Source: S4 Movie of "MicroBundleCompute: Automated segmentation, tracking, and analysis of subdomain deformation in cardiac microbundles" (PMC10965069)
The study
The authors present open-source software that tracks natural image texture (sparse optical flow) in movies of beating engineered heart tissue, to measure displacement and strain across the tissue.

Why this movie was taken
It is software output for Example 10 of the "Type 1" experimental data. Type 1 tissues are human iPSC-derived cardiomyocytes seeded with human ventricular cardiac fibroblasts in Matrigel and fibrin, in a PDMS well with two pillars (rectangular cross sections, spherical caps). They were filmed 5–7 days after seeding with a 4× objective at 30 Hz, 37°C and 5% CO2. Single panel: greyscale tissue image with tracked marker points overlaid. Dot colour is absolute displacement in pixels (dark purple 0, yellow about 4), measured from the first frame of each beat; it is not a fluorescent signal. The title prints frame and beat number (frame 21, beat 0 to frame 166, beat 6). Type 1 values in the text imply about 4 µm per original image pixel; there is no scale bar. Black edges suggest the image was rotated.

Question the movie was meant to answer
How does displacement vary across the tissue and over time during beating?

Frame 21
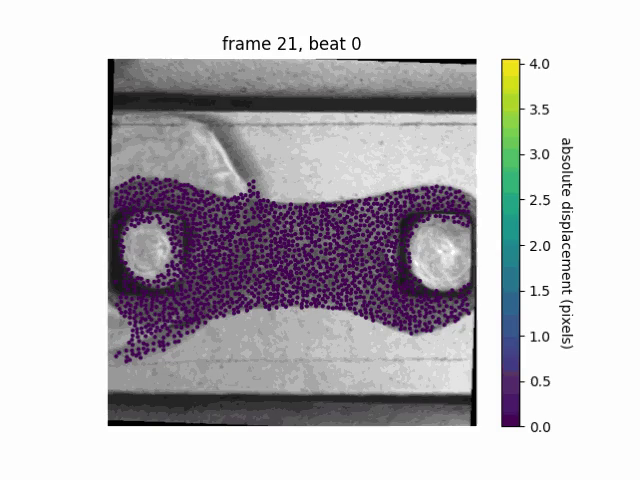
This engineered heart muscle is a band of human iPSC-derived cardiomyocytes and ventricular cardiac fibroblasts in a fibrin-Matrigel matrix, anchored around two flexible PDMS pillars. In such tissues, each action potential lets calcium in through L-type channels, triggering more release from the sarcoplasmic reticulum. Calcium binds troponin, myosin pulls on actin, and the sarcomeres shorten. Gap junctions spread excitation so the cells contract nearly together, while the matrix and junctions carry force to the pillars, whose elastic recoil helps re-stretch the tissue as calcium is cleared.

The cells have already compacted the gel: the band is narrowed at mid-span and broad around each pillar. Fibroblasts probably did much of this; in another iPSC heart-tissue model, constructs compacted within 72 hours only when cardiac fibroblasts were included (PMC10828555). The small projection on one edge and the tapering extension beside the left pillar are probably not tissue. Both lie on the dark rim of a curved, out-of-focus object that continues into the empty well, perhaps a bubble or film.

The tracked points ask how far each region moves per beat. All read zero because this frame is the reference for beat 0, so zero means "starting position", presumably near diastole, and not absence of tension. The concave edges suggest resting tension persists. The scale's upper end, about 4 pixels, corresponds to roughly 16 µm if the original-pixel calibration applies.

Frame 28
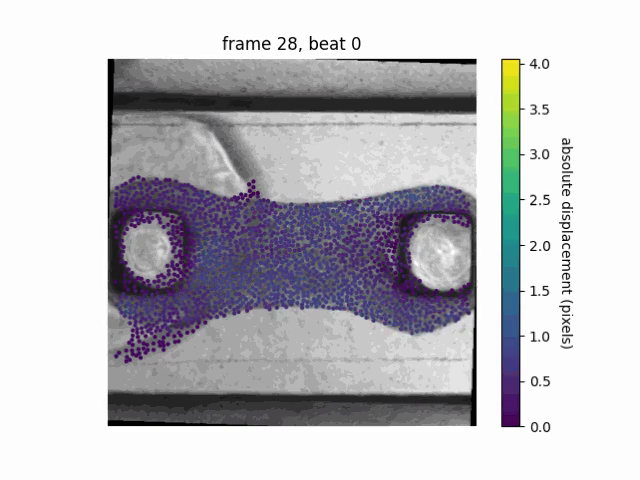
The muscle has left diastole, and its first movement is a pull toward the right post. Points stayed near zero through frame 26, about 170 ms at 30 Hz, supporting the earlier reading that the reference is a resting state. At frame 27, tissue around the right pillar and the adjoining half of the span shifts by about 0.2–0.35 pixel (roughly 1 µm) to the right, while the left half is still at rest. One frame (33 ms) later nearly the whole band has slid the same way by about 0.3–0.7 pixel.

This is inward motion for the left end but outward motion for the right. The span between has barely shortened and its middle may be slightly stretched, so the muscle pulling it probably lies at or behind the right pillar. Excitation beginning there and spreading leftward through gap junctions would produce this, with calcium release and cross-bridge cycling following. Displacement shows motion, not activation, and one frame is too coarse to measure conduction speed.

The points on the tapering extension and small projection stay still, as expected if they mark the shadow of an object in the well and not muscle. Points on and beside the pillars also stay low, so the posts have hardly begun to bend.

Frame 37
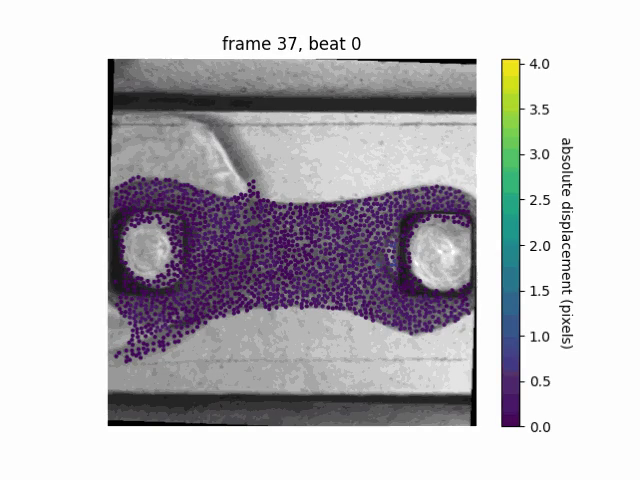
The cardiomyocytes complete the twitch and relax. At frame 29 the right side reverses: tissue that had slid toward the right post passes back through its starting position and heads inward, so parts of the mid-span and right side briefly read near zero. Early-activated heart muscle in other settings shortens first and is then stretched back as later regions contract (PMC10716988); something similar probably happens here.

Muscle inside the left pillar moves inward to about 2 pixels at frames 30–31. Tissue beside the right pillar moves inward most at frames 31–33, up to roughly 3.5 pixels (about 14 µm) at its inner edge. Mid-span stays low because the two pulls meet there, although it shortens too: the strain map of the same recording averages about 1.7% shortening at frames 31–32. Both posts bend inward by a similar 0.7–0.8 pixel (3 µm), so the larger right-hand excursion does not come from a softer right post; more compliant muscle or attachment there is likelier.

The left end recovers first. By frame 34 it is about 0.6 pixel out while the right is still about 1.5–2, so the span lies displaced to the left as it relaxes. By frame 37 almost all points are back, about 330 ms after motion began. Relaxation probably combines calcium removal by SERCA and sodium-calcium exchange, cross-bridge detachment, and recoil of pillars and matrix.

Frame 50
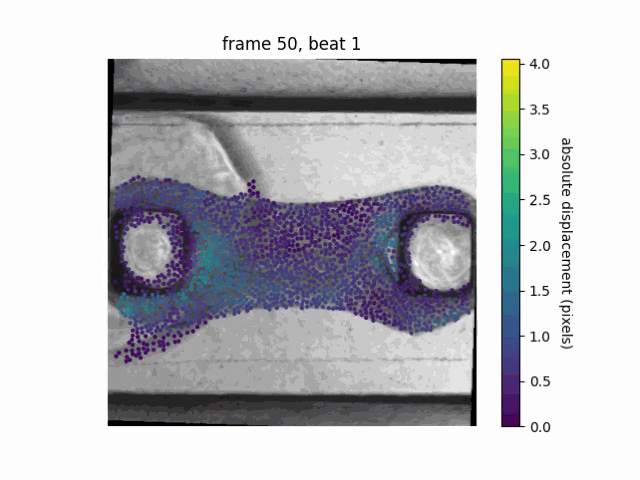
The tissue rests through a diastole of about 300 ms, then fires a second twitch. The small residual displacement beside the right pillar fades by frame 41, and the points look just as still after the reference resets for beat 1. The matrix and pillars have therefore returned the muscle almost to its starting length.

The region around the right pillar has begun to move by frame 48, about 21 frames (0.7 s, roughly 85 beats per minute) after the first onset. At frame 49 the whole band again slides toward the right post, by about 0.5 pixel. By frame 50 muscle inside the left pillar is 1.5–2 pixels inward and both posts have started to bend, while much of the upper mid-span and right side reads low. On the right this is no idle muscle: the tissue is passing back through its starting position as it reverses from outward to inward motion. The rhythm could be spontaneous, probably driven by immature pacemaker currents and calcium cycling, or externally paced; these frames cannot tell.

Because the sequence repeats, it reflects a stable activation route or fixed mechanical asymmetry. Right-hand cells probably shorten first and draw the span toward them; shortening farther left then pulls the right end back.

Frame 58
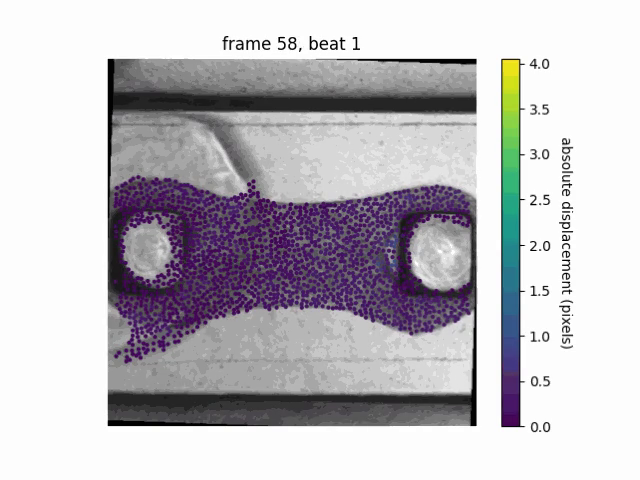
The cardiomyocytes finish the second twitch and relax, repeating the first beat's sequence. Tissue inside the left pillar peaks around frames 51–52, at about 2 pixels, while muscle beside the right pillar keeps moving inward, to roughly 3.5–4 pixels (about 15 µm) at frames 53–54. The right side then falls back within about 100 ms, and by frame 57 nearly the whole band is within about 0.5 pixel of rest, 300 ms after onset.

The nearly still zone migrates: it lies in the upper mid-span and right side at frame 50, then nearer the left, below the small projection, by frame 53. Both ends are moving inward, so this zone is where their pulls cancel. It starts near the right post because the band began the twitch by sliding that way, and it shifts left as the left end stops advancing while the right end is still drawn in. Low displacement there does not mean idle cells, because shortening depends on the displacement gradient; in the strain map of the same recording the middle of the span shortens by about 1.5–1.7% in this beat.

A small residue beside the right pillar persists at frame 58, perhaps from slow local recoil or tracking of the pillar rim.

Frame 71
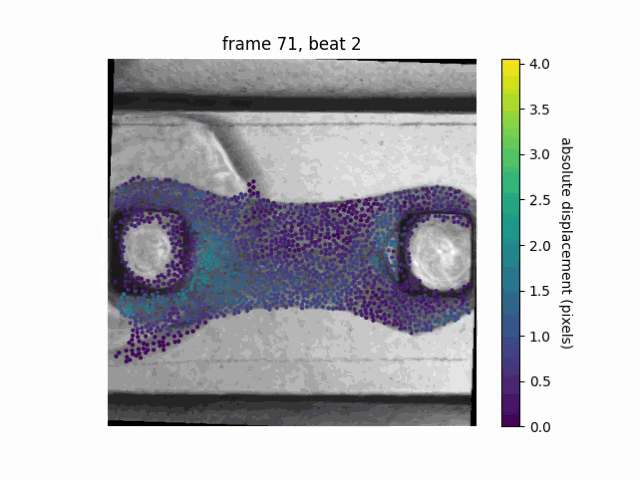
The cardiomyocytes rest for a second diastole and then fire a third twitch on the same schedule. The residue beside the right pillar has left the muscle by about frame 60; a few points at the gap hold a small value until the reference resets, more like tracking error than late recoil. The band then stays still through frame 67.

Faint motion returns in the right half by frame 69, about 21 frames (0.7 s) after the previous onset, again directed toward the right post. The two cycles match to within about a frame, so the pacemaker, whether intrinsic or external, is steady at this resolution.

By frame 71 the muscle inside and below the left pillar has moved about 1.5–2 pixels (6–8 µm) inward, while the upper mid-span remains low, much as at frame 50. The lower mid-span moves more, about 1 pixel, so the band is not simply sliding along its axis. Uneven muscle or fibre alignment could explain this. The tapering extension stays still even beside moving muscle, which fits the shadow of something lying in the well better than a tethered strand.

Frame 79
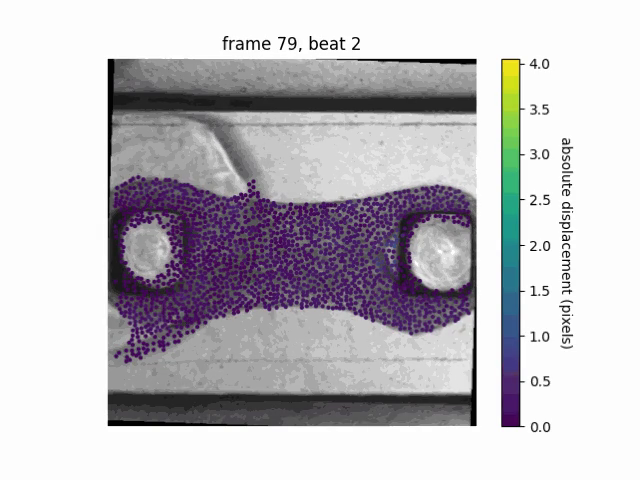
The cardiomyocytes complete a third twitch and relax, with the left-then-right sequence of the earlier beats. Muscle inside the left pillar peaks near frame 72 at about 2 pixels, while tissue beside the right pillar keeps moving to roughly 3.5 pixels (14 µm) at frames 74–75. By frame 76 the right side is already falling back, and by frame 78 most of the band is within about 0.5 pixel of rest, roughly 300 ms after onset. Such consistent amplitude and timing suggest similar calcium release and clearance on each beat, though calcium is not measured here.

The largest excursion borders a small gap between the tissue and the right pillar's inner face. Muscle there probably has a partly free edge, so it can pull away from the post more than firmly held tissue. This could also explain the residue of about 1 pixel at frame 79, similar to that at frame 58: a loosely supported edge would recoil late, although changing texture at the gap could bias the tracking.

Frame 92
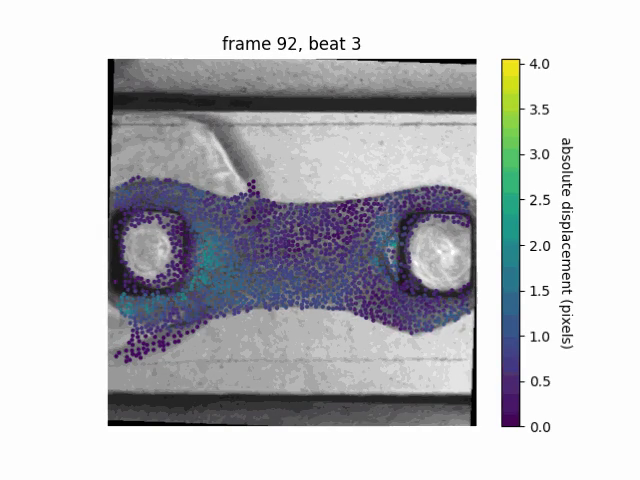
The cardiomyocytes relax fully, rest, and begin a fourth twitch on the same schedule. The residue beside the right pillar fades to almost nothing by frames 81–83, before the reference resets for beat 3, so that edge really recovers and is not just re-zeroed. Faint motion reappears in the right half by frame 90, again about 21 frames (0.7 s) after the last onset, and at frame 91 the whole band slides about 0.5 pixel toward the right post.

By frame 92, muscle inside the left pillar has moved about 2 pixels (8 µm) inward, while the upper mid-span, where the two pulls meet, moves little. Tissue at the right-hand gap has already reversed and is 1–1.5 pixels inward.

Muscle wrapping the outer sides of both pillars also moves, by about 0.6–1.2 pixels. The posts themselves are already bending inward by about 0.4–0.7 pixel, so they are loaded early in the twitch and store elastic energy that can help re-stretch the muscle. The loops move further than the posts they surround, at least on the left, so they probably also shorten or slide around them.

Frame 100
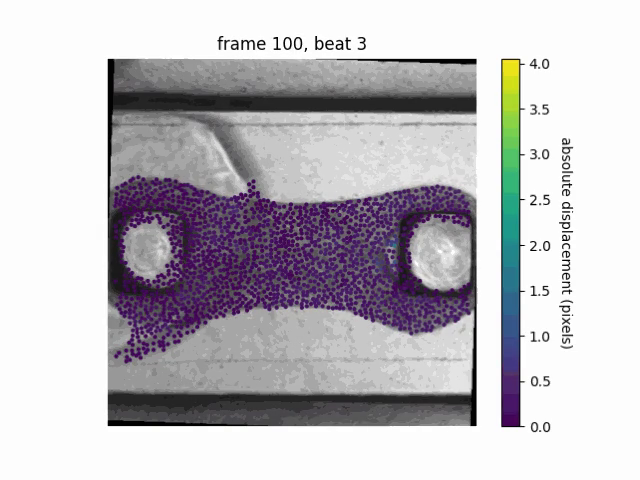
The cardiomyocytes complete the fourth twitch and relax. Muscle inside the left pillar peaks around frames 93–94, at about 2 pixels, and is falling by frame 96. Tissue at the right-hand gap reaches 3.5–4 pixels at frames 95–96, then drops below about 0.5 almost everywhere by frame 99. The two ends therefore peak about 50–60 ms apart. That is longer than electrical spread is likely to take: a printed iPSC-cardiomyocyte tissue conducts at about 16 cm/s (PMC10693443), which would cross a millimetre in about 6 ms. In the strain map of the same recording, the two ends of the span also shorten almost together, well within one frame, with the middle up to a frame behind. The lag thus probably reflects the span being hauled back to the left late in the twitch, through unequal ends or timing beyond the mapped region, and not slow conduction along it.

At peak, muscle looping behind the right pillar also moves about 2–2.5 pixels, while both posts bend inward by roughly 0.7–0.8 pixel (3 µm). Similar bending on the two sides is what force balance predicts for equally stiff posts, and their recoil probably helps re-stretch the muscle.

A residue of about 1 pixel remains at a few gap points, consistent with late recoil of a loosely held edge or with tracking error there.

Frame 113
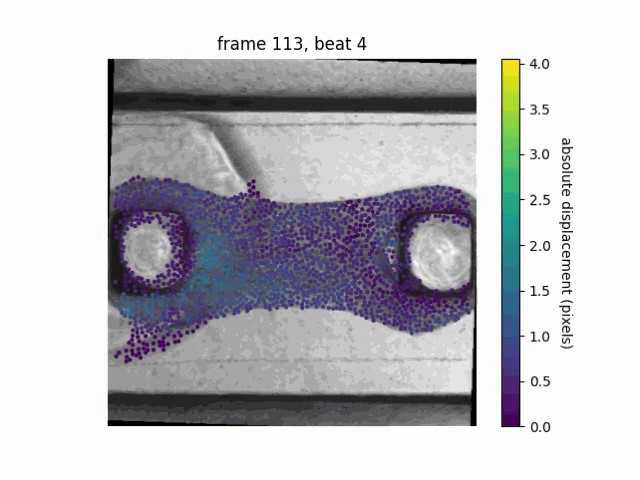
The cardiomyocytes finish relaxing, rest, and start a fifth twitch. The muscle at the right-hand gap recovers by about frame 102. An isolated point there keeps about 1.4 pixels unchanged until the reference resets for beat 4; since its neighbours are back at rest, this is probably a tracking error and not stretched tissue. The band is then still through frame 110, so the sarcomeres appear to hold a stable resting length between beats.

Motion is barely detectable at frame 111, in the lower right loop. At frame 112 the whole band slides toward the right post, by about 0.6 pixel on the right but only 0.3 on the left, so the right-hand lead persists. By frame 113, muscle inside the left pillar has moved about 1.5 pixels (6 µm) inward. Displacement falls to roughly 0.5–1 pixel across mid-span and below 0.5 in a patch nearer the right pillar. The left-hand points are heading toward that patch, so the muscle between is shortening, while the strip next to the left post, which moves less, is probably being stretched as a series elastic element.

The gap edge is less displaced than at frame 92, exactly 21 frames earlier. This cycle is longer by only a fraction of a frame, under 10 ms, so the pacemaker has hardly changed.

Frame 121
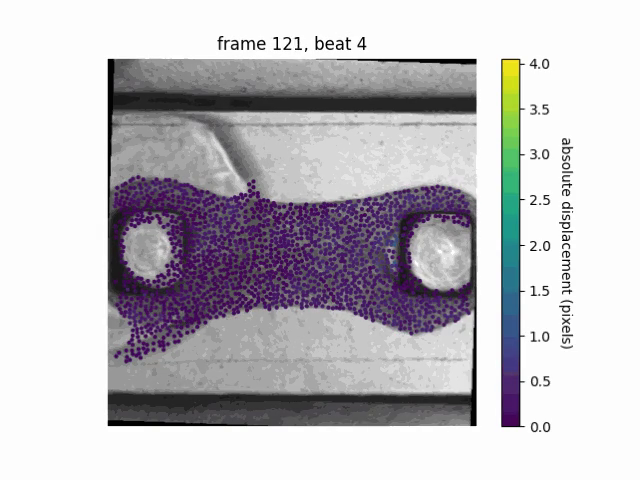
The cardiomyocytes complete the fifth twitch and relax. Muscle inside the left pillar peaks near frames 114–115 at about 2 pixels. The edge at the right-hand gap reaches 3.5–4 pixels (about 15 µm) at frames 116–117, then falls quickly, and most of the band is at or below 0.5 by frame 120. That peak is 21 frames after the fourth, so the rhythm is unchanged at this resolution.

The low-displacement patch travels leftward during shortening, from near the right pillar at frame 113, through upper mid-span at 114, to below the small projection by 116–117. Both ends are moving inward throughout, so the patch marks where their pulls cancel. Right-hand muscle probably shortens first and draws the span toward the right post; later shortening farther left then pulls the right end back. Activation order remains a guess without calcium data, but the strain map of the same recording shows all parts of the span shortened together by frames 115–116, averaging about 1.7%, so no region is simply idle.

A small residue persists at the gap, consistent with late recoil or poor tracking there.

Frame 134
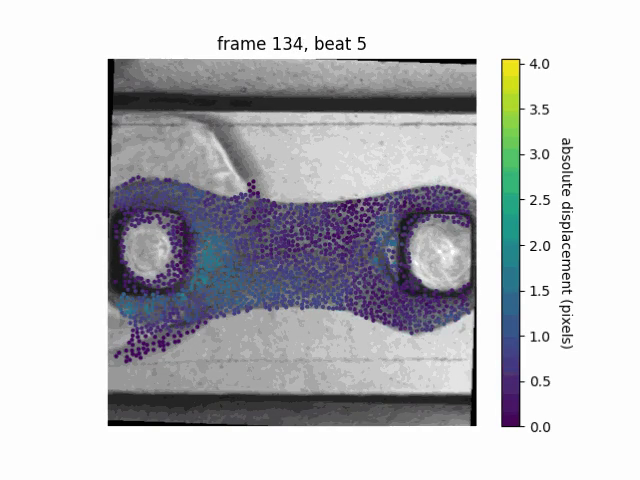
The cardiomyocytes finish relaxing, rest, and begin a sixth twitch, with the right-hand muscle again moving first. The residue at the right-hand gap fades by frame 125, before the beat 5 reference is set, and the band stays still through frame 131. At frame 132, tissue around the right pillar and the adjoining span shifts faintly, below about 0.5 pixel, while the left half is still at rest. One frame later the whole band has slid about 0.5 pixel toward the right post. This fits earlier activation at the right end, because softness or loose anchorage alone would not make that end move outward.

By frame 134, muscle inside and below the left pillar has moved about 1.5 pixels (6 µm) inward within about 67 ms, a fast rise expected of near-synchronous cross-bridge recruitment. The low patch lies in upper mid-span and toward the right pillar, where the opposing pulls now balance.

Five cycles since the first onset span about 105 frames, or 0.70 s each (about 86 beats per minute). The slightly longer previous cycle was therefore jitter of a few milliseconds, not slowing of the pacemaker.

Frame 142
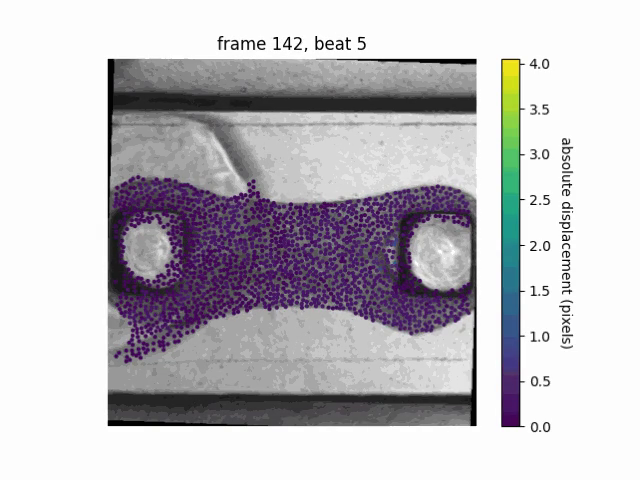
The cardiomyocytes complete the sixth twitch and relax. Muscle inside the left pillar peaks around frames 135–136 at about 2 pixels and is falling by frame 138, when the right-hand gap edge is still near its maximum of 3.5–4 pixels (about 15 µm). Most of the band then drops below about 0.5 pixel by frame 141, with tissue around the right pillar slightly behind.

The left end's return and the right end's late excursion are the same leftward motion, mirroring the rightward slide at onset. At frames 139–141, muscle in the loop on one side of the left pillar even moves past its starting position, about 0.2–0.3 pixel outward. Muscle at that end is therefore probably still shortened when the right end has begun to give way, and hauls the span back; recoil of its stretched attachment could contribute. A right-first, left-last twitch would explain both slides, though calcium is not measured.

The right end falls over about 100 ms, against roughly 170 ms from onset to peak. Elastic recoil of the posts, which bent about 0.8 pixel inward, probably assists calcium removal. The gap edge again keeps about 1 pixel at frame 142, while the peak comes 21 frames after the fifth, so strength and rhythm remain steady.

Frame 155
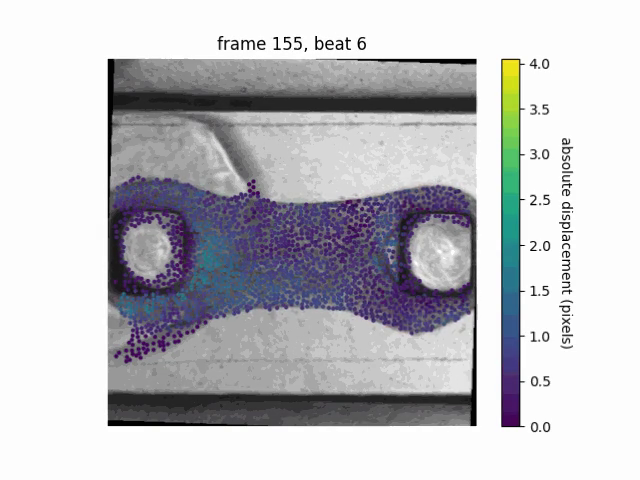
The cardiomyocytes finish relaxing, rest, and begin a seventh twitch with the right-hand muscle again moving first. The residue at the right-hand gap has almost gone by frame 146, before the beat 6 reference is set, so the edge again recoils rather than just being re-zeroed. The band is still through frame 152; faint motion appears around the right pillar at frame 153, and a frame later the whole band slides toward the right post. Six cycles since the first onset span about 126 frames, still 0.70 s each, so the pacemaker shows no drift.

By frame 155, muscle inside and below the left pillar has moved about 1.5 pixels (6 µm) inward, while the upper mid-span and a patch toward the right pillar stay low. The posts have begun to bend inward, about 0.4 pixel each.

The moving loop below the left pillar lies right beside the tapering extension, which does not move at all. Attached tissue would be dragged at least a little, so the extension is probably the shadowed rim of an object in the well, not muscle or matrix loading the loop.

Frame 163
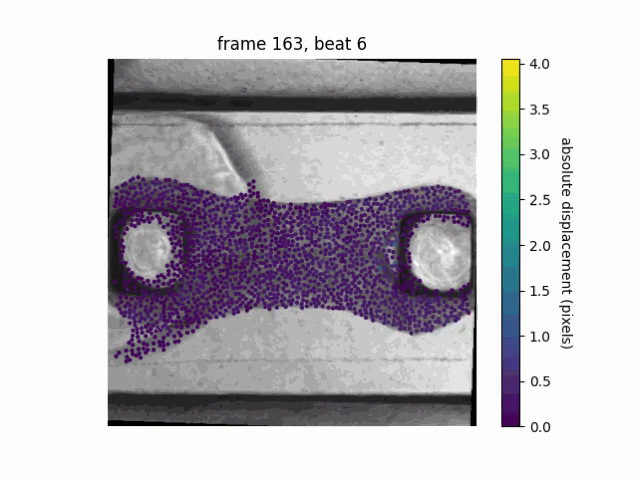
The cardiomyocytes complete the seventh twitch and relax. Muscle inside the left pillar is displaced about 2 pixels at frames 156–157, while the right-hand gap edge reaches 3.5–4 pixels (about 15 µm) at frames 158–159. Both ends move inward, so the span shortens by roughly 4.5–5 pixels (about 18–20 µm), close to 2% of its length. The strain map of the same recording agrees: about 1.7% on average at frame 158, ranging from roughly 0.5% to 2.9% between regions. Such modest shortening fits muscle pulling against anchored posts, which bend only about 0.8 pixel (3 µm) each, so much of the contraction becomes tension.

At frame 159 the left end is already returning while the right end holds, so the shortened span is shifting leftward as a whole. By frame 160 both ends are falling, which is relaxation, but the leftward pull outlasts that moment: at frames 161–162 the mid-span is still displaced to the left and muscle in a loop beside the left pillar lies about 0.3 pixel outward of its starting position. The left end is probably the last to let go. The steepest fall comes at frames 160–162, to about 0.5 pixel, probably recoil aiding cross-bridge detachment. A few gap points again keep about 1 pixel at frame 163.

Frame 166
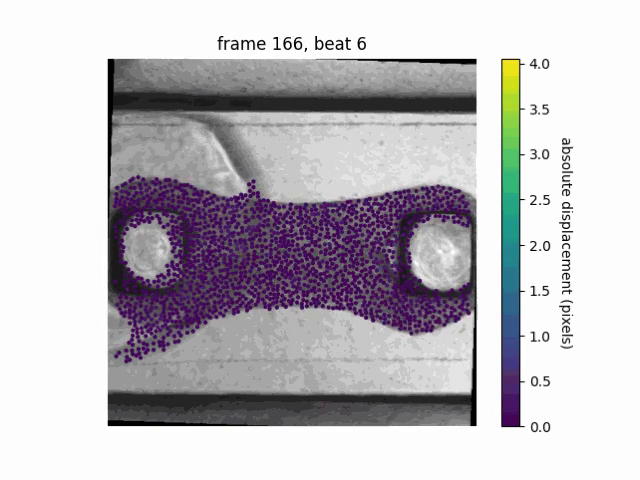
The cardiomyocytes finish relaxing after the seventh twitch, and the movie ends with the tissue in diastole. At frame 163 the right half still carries a faint leftward displacement of about 0.3 pixel, strongest around the right pillar. It is almost gone one frame later, about 370 ms after onset, and the band then stays still. The right end returns last, perhaps because it moved furthest, because muscle farther left lets go late, or because matrix and cells recoil viscoelastically.

Only a few points at the right-hand gap remain displaced, and their values level off at up to about 0.8 pixel by frame 165 without fading further. Slow calcium clearance throughout the tissue would leave a broader residue, and late recoil should keep declining, so tracking error in the texture-poor gap is the likelier cause.

Across seven beats, timing and pattern repeat closely, so regional differences probably reflect stable architecture, anchorage and activation route. Small displacement still cannot identify weak muscle; that needs strain.

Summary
Human iPSC-cardiomyocytes contract together in a fibroblast-compacted fibrin-Matrigel band held by two pillars. In such tissue, gap junctions spread each action potential, released calcium activates the sarcomeres, and force passes through cells and matrix to the posts. Calcium removal and elastic recoil then restore length; neither voltage nor calcium is measured here.

The band rests from frame 21, then twitches seven times in 4.8 s, with onsets from frame 27 to about frame 153, every 21 frames (0.70 s, 86 beats per minute). Each twitch starts with tissue around the right pillar moving outward, and within a frame the whole band slides about 0.5 pixel toward that post. The right side then reverses and both ends move inward. Muscle inside the left pillar peaks at about 2 pixels (8 µm), roughly 120 ms after onset; the inner edge beside the right pillar peaks at 3.5–4 pixels (about 15 µm), 45–75 ms later. Both posts bend inward by a similar 0.7–0.8 pixel (3 µm). Nearly all tissue is back at rest 300–370 ms after onset. Amplitude and rhythm stay steady, so excitation and recoil repeat reliably, whether the pacing is intrinsic or external.

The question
Displacement is greatest beside the right pillar, moderate inside and below the left, about 0.8 pixel or less on the posts, and low in a mid-span zone that migrates leftward as the opposing pulls shift. The left end peaks before the right in every beat. Frames 28 and 49 show the opening slide, frames 53–54, 95–96 and 158–159 the right-hand peak; frames 21 and 166 show rest. The still "tapering extension" and "small projection" are probably the rim of an object in the well, not tissue.

The movie answers clearly for magnitude and timing, but the colours hide direction, and low displacement does not mean little shortening. In the strain map of the same recording (S5 Movie), the whole span shortens by about 1.7% on average, including the nearly still zone. Resetting the reference each beat could hide slow drift, although near-complete recovery before resets argues against much. At 33 ms per frame, activation order is unresolved.

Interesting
1. The band slides toward the right post at onset and lies displaced toward the left post as it relaxes, when a loop beside the left pillar moves slightly outward. Both slides are secure. Right-first, left-last contraction would explain them, like the early shortening and rebound stretch of early-activated myocardium (PMC10716988). Unequal stiffness alone would not easily move the right end outward, but the cause is unproven. Fast voltage or calcium imaging while pacing each end in turn would test it.

2. The edge at the right-hand gap moves furthest although the two posts bend equally, so muscle there may be loosely held, more compliant, or starting to detach. Confidence is moderate. The residue of up to about 1 pixel at a few gap points is weaker evidence, because some of these points hold a constant value while their neighbours are at rest. Higher-magnification confocal imaging over days, and tracking embedded beads, would test it.

3. Shortening is uneven: in the strain map the middle of the band's width shortens by about 2.2% and the two sides by about 1.4–1.5%, a pattern that repeats from beat to beat and that displacement does not show. Denser or better aligned cardiomyocytes along the axis could cause this; so could a stiffer, fibroblast-rich edge. The pattern is fairly secure, its cause a guess. Staining for troponin and vimentin in the same tissue after filming would separate these.

